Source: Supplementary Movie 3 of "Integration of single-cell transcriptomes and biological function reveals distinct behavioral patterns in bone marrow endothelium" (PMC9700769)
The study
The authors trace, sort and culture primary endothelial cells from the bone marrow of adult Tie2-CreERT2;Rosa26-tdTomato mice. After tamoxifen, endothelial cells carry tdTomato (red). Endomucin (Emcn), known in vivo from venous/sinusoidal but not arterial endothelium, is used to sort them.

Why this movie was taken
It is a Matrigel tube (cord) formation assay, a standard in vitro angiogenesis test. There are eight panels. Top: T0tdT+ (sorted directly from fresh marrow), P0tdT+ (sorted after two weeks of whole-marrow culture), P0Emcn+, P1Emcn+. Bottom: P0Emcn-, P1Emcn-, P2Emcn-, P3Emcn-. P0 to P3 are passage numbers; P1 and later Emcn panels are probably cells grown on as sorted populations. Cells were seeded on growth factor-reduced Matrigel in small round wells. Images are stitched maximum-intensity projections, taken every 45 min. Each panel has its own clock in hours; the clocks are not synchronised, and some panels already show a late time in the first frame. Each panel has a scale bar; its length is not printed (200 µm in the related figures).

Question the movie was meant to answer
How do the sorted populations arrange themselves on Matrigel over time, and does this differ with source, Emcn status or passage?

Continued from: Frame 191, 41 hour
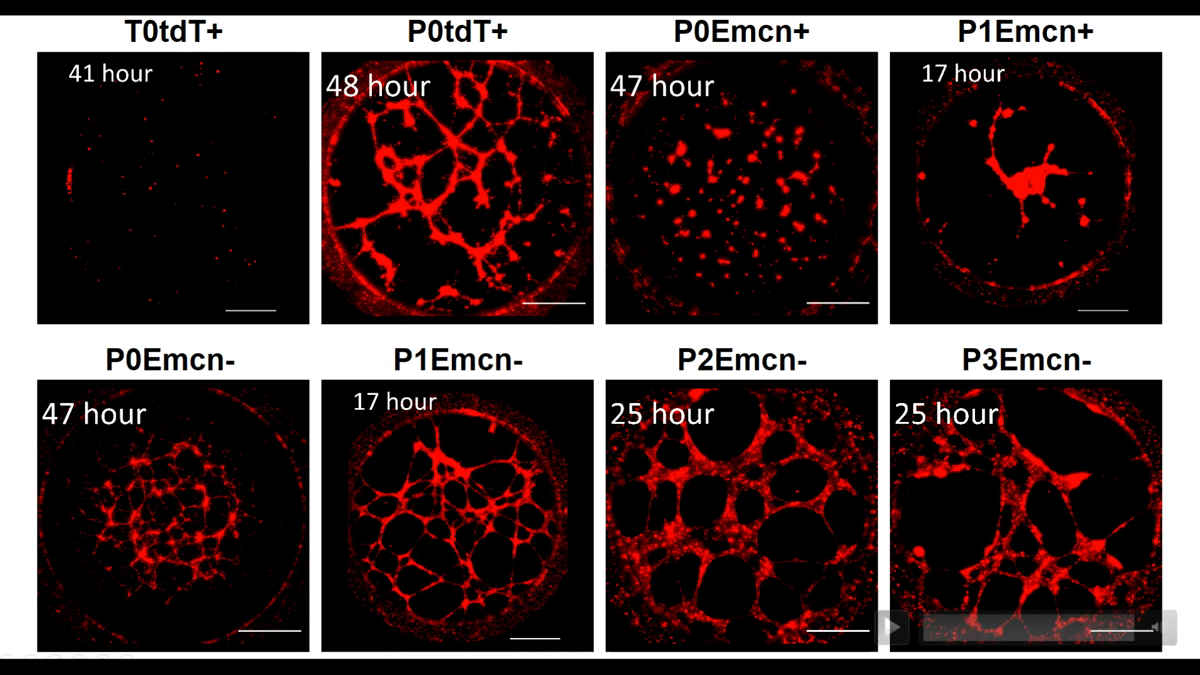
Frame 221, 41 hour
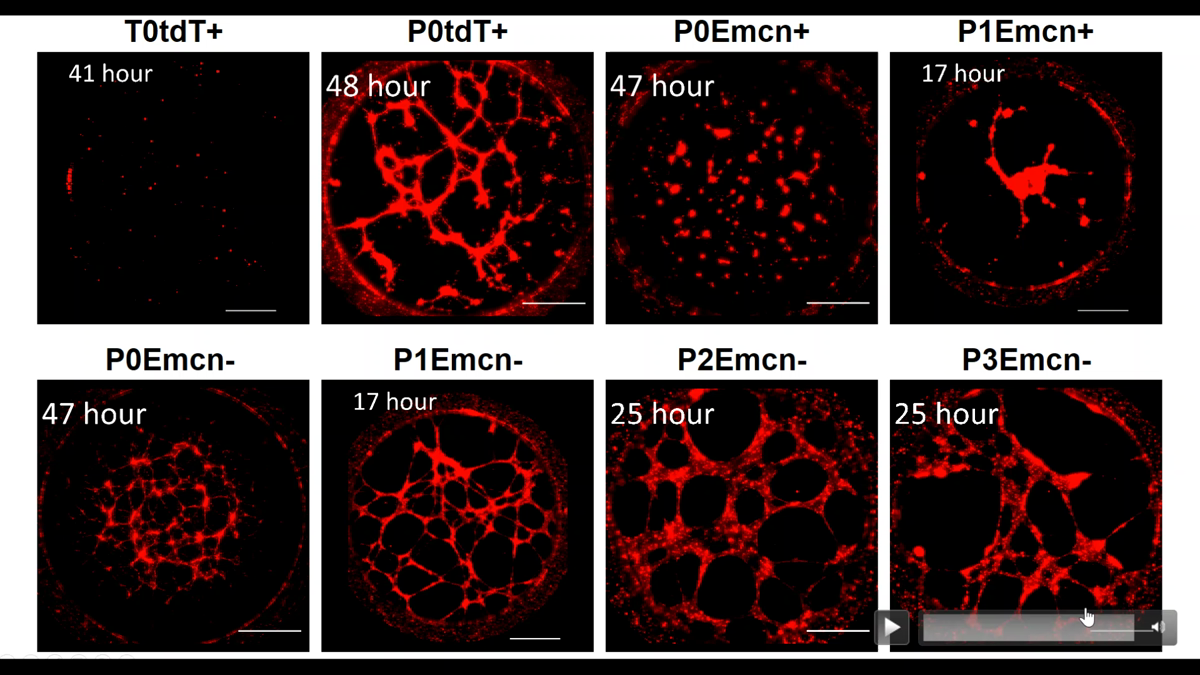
The cells do nothing new here, because every population's clock has stopped and each panel holds its last recorded state. This stillness therefore says nothing further about stability, including whether P0tdT+ loops or P0Emcn+ islands had truly settled by 47-48 h.

The held endpoints also have different ages: both P1 populations end at 17 h and P2 and P3Emcn- at 25 h, while P0Emcn- cells reach 47 h. P1Emcn- cells might still have coarsened or collapsed as P3Emcn- cells did, so the fairest Emcn comparisons are within P0 and within P1. There, Emcn- cells hold connected cords while Emcn+ cells end as islands at P0 and as one contracted mass with a few surviving arms at P1. My summary that Emcn+ cells "compact" therefore covers two outcomes, local clumping and collapse of a network that had first formed, which may not share a cause.

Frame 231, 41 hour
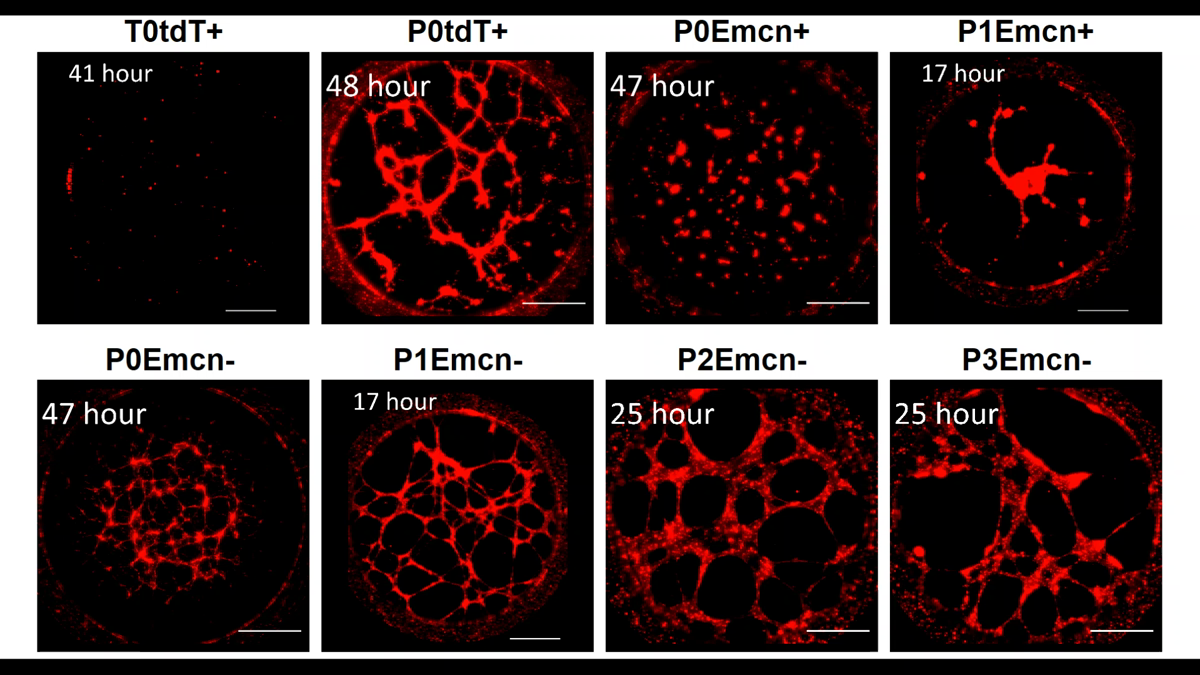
The cells do nothing new over this interval: every clock is still stopped and each population holds the same final arrangement, so no further time in culture is being shown and the stillness cannot be read as stability.

The held endpoints do add two details. P2 and P3Emcn- cells include many separate tdTomato-bright points within and beside their thick walls, whereas P1Emcn- cords look smooth and continuous. Later-passage cells are therefore probably less fully spread or joined into their cords, perhaps through weaker junctions, although rounded or dying cells, surplus cells from denser seeding, or the smaller scale of the P1 view would look similar. This could help explain why P3 links broke, but P2 shares the feature and kept its loops, so it cannot be the whole cause.

P2 and P3 are also shown about 1.26 times larger than P1: their scale bars are longer, and P0 wells shown with the same long bar span the same number of bars as the P1 wells, so the bars mark equal lengths. Allowing for that, P2 cells hold cell-free spaces about as wide as those of P1, while the widest P3 spaces are nearly twice as wide. Marked over-coarsening is therefore a feature of P3, not of later passage in general, at the times each clock stopped.

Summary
Endothelial cells on basement membrane gel probably organise by adhering, pulling on the gel and one another, and migrating along tensed tracks; in modelling work, traction and the cells' response to gel strain are enough to build networks (PMC4133044). tdTomato shows lineage and position, not lumens. The opening late views are the later endpoints, so the sequences effectively start from dispersed cells.

P1Emcn- cells meshed by 4 h and coarsened into smooth cords by 9-10 h, held to 17 h. P1Emcn+ cells also meshed early, then collapsed into one armed mass between 10 and 17 h. P2 and P3Emcn- cells built cords by 8 h and opened similar gaps by 14 h; P2 kept its loops to 25 h, while P3 tore into wide voids between about 18 and 23 h. P0 cells clumped first: P0tdT+ islands put out arms from 9-10 h and linked into loops by 20-29 h that lasted to 48 h, P0Emcn- began bridging at about 20 h and had a mesh by 38 h, P0Emcn+ never bridged by 47 h. T0tdT+ cells converged only at the centre, into a cluster that slid or migrated to the edge by about 35 h.

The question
The movie answers this partly. How each population arranges itself is clear: freshly sorted cells make no network, P0tdT+ and all Emcn- populations make one, P0Emcn+ cells form islands, and P1Emcn+ cells contract. The 14-17 h frame separates the P1 populations; the 20-31 h frames show P0Emcn- bridging; the 47-48 h endpoints show the P0 outcomes. Within Emcn- cells, culture beyond P0 speeds assembly, but P3 is less stable.

Whether source, Emcn status or passage causes these differences is unresolved. There is one well per condition, seeding density differs, and clocks stop between 17 and 48 h. Emcn itself is an unlikely brake: in human retinal endothelial cells its knockdown reduced tube formation and its overexpression increased it (PMC5719432). It may instead mark a different cell state.

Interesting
P0tdT+ and P0Emcn- wells nearly doubled their tdTomato signal while bridging, whereas the P0Emcn+ signal stayed flat. Networks may form late at P0 because dividing cells add material, and in the unsplit P0tdT+ population Emcn- cells may bridge between cohesive Emcn+ islands. The signal difference is clear; its cause is not, because spreading of stacked cells or brighter cells would also raise it. Use EdU with and without a division inhibitor, and mix differently labelled Emcn+ and Emcn- cells at fixed total density.

P1Emcn+ cells lost a network they had already formed, suggesting contraction exceeding anchorage. The collapse is certain, its cause only plausible. Test with traction force microscopy, low-dose blebbistatin or ROCK inhibitor, integrin and VE-cadherin staining, and Emcn knockdown or re-expression at matched density.

About two-thirds of the outer T0tdT+ cells vanished between 2 and 41 h, with little movement toward the cluster. Survivors kept their brightness, which argues against bleaching. Fresh marrow endothelial cells may die without niche support, leaving too few to connect, though detachment is possible. Use viability and caspase dyes, add VEGF or stromal cells, and seed at P1 density.

